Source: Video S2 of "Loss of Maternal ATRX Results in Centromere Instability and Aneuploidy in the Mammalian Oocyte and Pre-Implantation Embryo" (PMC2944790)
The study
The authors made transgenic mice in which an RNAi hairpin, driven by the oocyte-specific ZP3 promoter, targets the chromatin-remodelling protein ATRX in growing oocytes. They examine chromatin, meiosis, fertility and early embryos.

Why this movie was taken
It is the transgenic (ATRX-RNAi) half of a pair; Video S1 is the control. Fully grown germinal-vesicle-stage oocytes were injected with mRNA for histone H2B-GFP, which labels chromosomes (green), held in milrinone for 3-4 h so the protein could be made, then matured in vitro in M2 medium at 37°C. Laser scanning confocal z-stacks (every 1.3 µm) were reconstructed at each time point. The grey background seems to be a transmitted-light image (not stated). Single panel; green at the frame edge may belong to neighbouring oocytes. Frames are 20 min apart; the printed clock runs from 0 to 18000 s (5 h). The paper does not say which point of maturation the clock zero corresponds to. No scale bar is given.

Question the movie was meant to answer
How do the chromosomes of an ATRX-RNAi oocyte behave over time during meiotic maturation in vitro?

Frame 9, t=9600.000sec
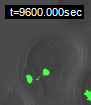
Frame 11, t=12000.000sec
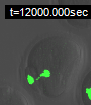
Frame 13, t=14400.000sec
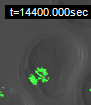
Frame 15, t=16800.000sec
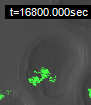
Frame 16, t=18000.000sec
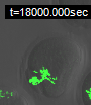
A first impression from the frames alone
Two visibly separate chromosome sets become joined again long after anaphase I. Seen: the sets are separate at 13200 s, then a chromatin link appears by 14400 s and stays thick through four frames. Established: after anaphase I the polar body normally seals off from the oocyte. Inference: either chromosomes from the spreading oocyte set entered an unclosed boundary, or a hidden bridge was thickened as chromatin was drawn along it. A polar body that stays open could return chromatin to the egg or lose more, so ploidy might be set after anaphase rather than during it. Overlap in projection remains possible.

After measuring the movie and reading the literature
Separated egg and polar-body chromosomes touch again
In one ATRX-depleted mouse egg, the chromosomes kept and the chromosomes cast off overlap again in the flattened image nearly three hours after they were pulled apart, but chromatin had been trailing between them all along and the movie cannot show whether they truly rejoined through an open neck.

At the first meiotic division an oocyte keeps one chromosome set and expels the other in a polar body, whose neck then seals. The claim is that in this ATRX-RNAi oocyte the sets parted and later joined. First, what cannot be tested: whether the link is physical, whether the neck is open, and whether ATRX loss is the cause. The movie is one flattened, clipped view of one oocyte (1 of 1; control 0 of 1).

The joining exists in the image. The main masses are apart in 7 of 7 frames 6-12 and one connected object in 4 of 4 frames 13-16. The best path between them is near cytoplasmic noise in frames 6-12 and near saturation by 15-16. Frame 13 is only a corner-thin contact; frames 14-16 have a waist a few pixels wide. Drift and repeated frames do not explain it. The control's sets approach to 4.1 pixels at frame 9 but never join.

'Joined again' needs qualifying, because the gap was never clean. A lagging mass, tails and fragments lie between the sets in every frame from 6 to 12. The oocyte set doubles in area between frames 10 and 12, and at contact the polar-body set shifts about two pixels toward the oocyte without gaining area. I infer a badly resolved anaphase I followed by contact of two moving sets. Against this, I tested whether the link lies on the earlier trail: both sets are so wide by then that any overlap would cover it, and in frames 13-14 the middle of the neck is centred elsewhere. Overlap across a sealed membrane is therefore almost equally likely.

A polar body that stays open cannot be decided. The lower cleft persists to the last frame, so the polar body did not simply collapse; the upper cleft is no clearer than cytoplasmic texture, and green hides the membrane at the link.

The paper prints both states in Figure S3, at 12 h and 15 h, but the passages read describe only segregation defects and place them at metaphase II. The movie shows trouble already at anaphase I.

The literature makes this less surprising. Anaphase I bridges follow Wapl deletion, and chromosomes are trapped at the neck in hybrids. Nearest, wild-type oocytes from three-week-old mice lag in 92.2% and retract the polar body in 16.6%; this study used females of 22-24 days, so age alone could suffice. Normal necks appear sealed by about two hours, so a real link this late would be abnormal. It is a single, unproven new case of a known kind.

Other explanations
1. Projection overlap of two expanded sets either side of a sealed membrane (about 45% as the whole explanation of the joining). FOR: z reconstruction; polar-body set swings 2-3 px toward the oocyte exactly at contact; frame 13 is mere touching; both sets are wide enough laterally to overlap by chance. AGAINST: a narrow strand-like waist persists in frames 15-16 and in the sharper Figure S3 print at 15 h; a print is the same projection, so this is weak.
2. Partial polar-body retraction or an unabscised neck (about 30%; overlaps with the best explanation). FOR: the dark cleft on the upper side moves from about 9.5 to 5.5 px, frames 9-16. AGAINST: the lower cleft keeps position and contrast (ptp 12-17 at offset 12, bright line at about 4 px to frame 16), so no wholesale retraction; upper-side contrast (7-12) is not above the cytoplasm null (5-13), so that movement is not reliable. The opaque green hides the membrane at the link.
3. Chromatin moving through an open boundary either way (under 10%). AGAINST: polar-body-side area stays about level; clipping prevents a real test.
4. ATRX loss as cause versus juvenile background: source females were 22-24 days old; 3-week-old wild-type mouse oocytes show 92.2% anaphase I lagging and 16.6% polar-body retraction. One oocyte per genotype cannot separate these.
5. Threshold or frame artefact: rejected for frames 6-12 and 14-16, borderline for 13.

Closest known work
Nearest: PMC13192740 (opened; bioRxiv 2026): live 3-week-old mouse oocytes, 92.2% anaphase I lagging, failure of meiosis I by polar-body retraction in 16.6%, none in young adults. Same: mouse, same age class, lagging then failure to keep the halves apart. Differs: no ATRX, excess cohesion is the cause; here part of the cleft stays. Left as new: one ATRX-RNAi oocyte in which the sets meet late with the lower cleft still visible, physical continuity unproven.
PMC12871464 (passages opened): hybrid mouse oocytes, chromosomes trapped between egg and polar body. Differs: SGO2 cause; passages read describe no later rejoining.
PMC7147110 (passages opened): Wapl deletion by Zp3-Cre, anaphase I bridges in 43%, none in controls, H2B every 20 min. Differs: gene; passages read describe no rejoining.
PMC10654508 (passages opened): in their live example the midbody remnant sits apart from about 2 h after anaphase onset, suggesting abscission; the link here comes about 2 h 40 to 3 h after anaphase.
PMC4418673 (passages opened): central spindle persists between oocyte and polar body under nicotinamide, but chromatin decondenses.
PMC12017502 (passages opened): separase control; not the same event.

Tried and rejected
Threshold or noise artefact: the sweep keeps frames 6-12 apart (high-threshold calls at frame 6 are fragmentation below the 20 px rule) and 14-16 joined at most levels up to about 120; frame 13 is fragile. The same rule gives false 'joined' calls in the control at high thresholds, so the nearest-edge gap was used there. Drift and repeated frames: rejected. Same-track test for the link: not discriminating, partly against; my earlier argument from the track is withdrawn. Chromatin transfer: no gain on the polar-body side, but clipping prevents a real test. Wholesale polar-body retraction: lower cleft persists; upper side inconclusive against the cytoplasm null. Neighbours as replicates: cut off.

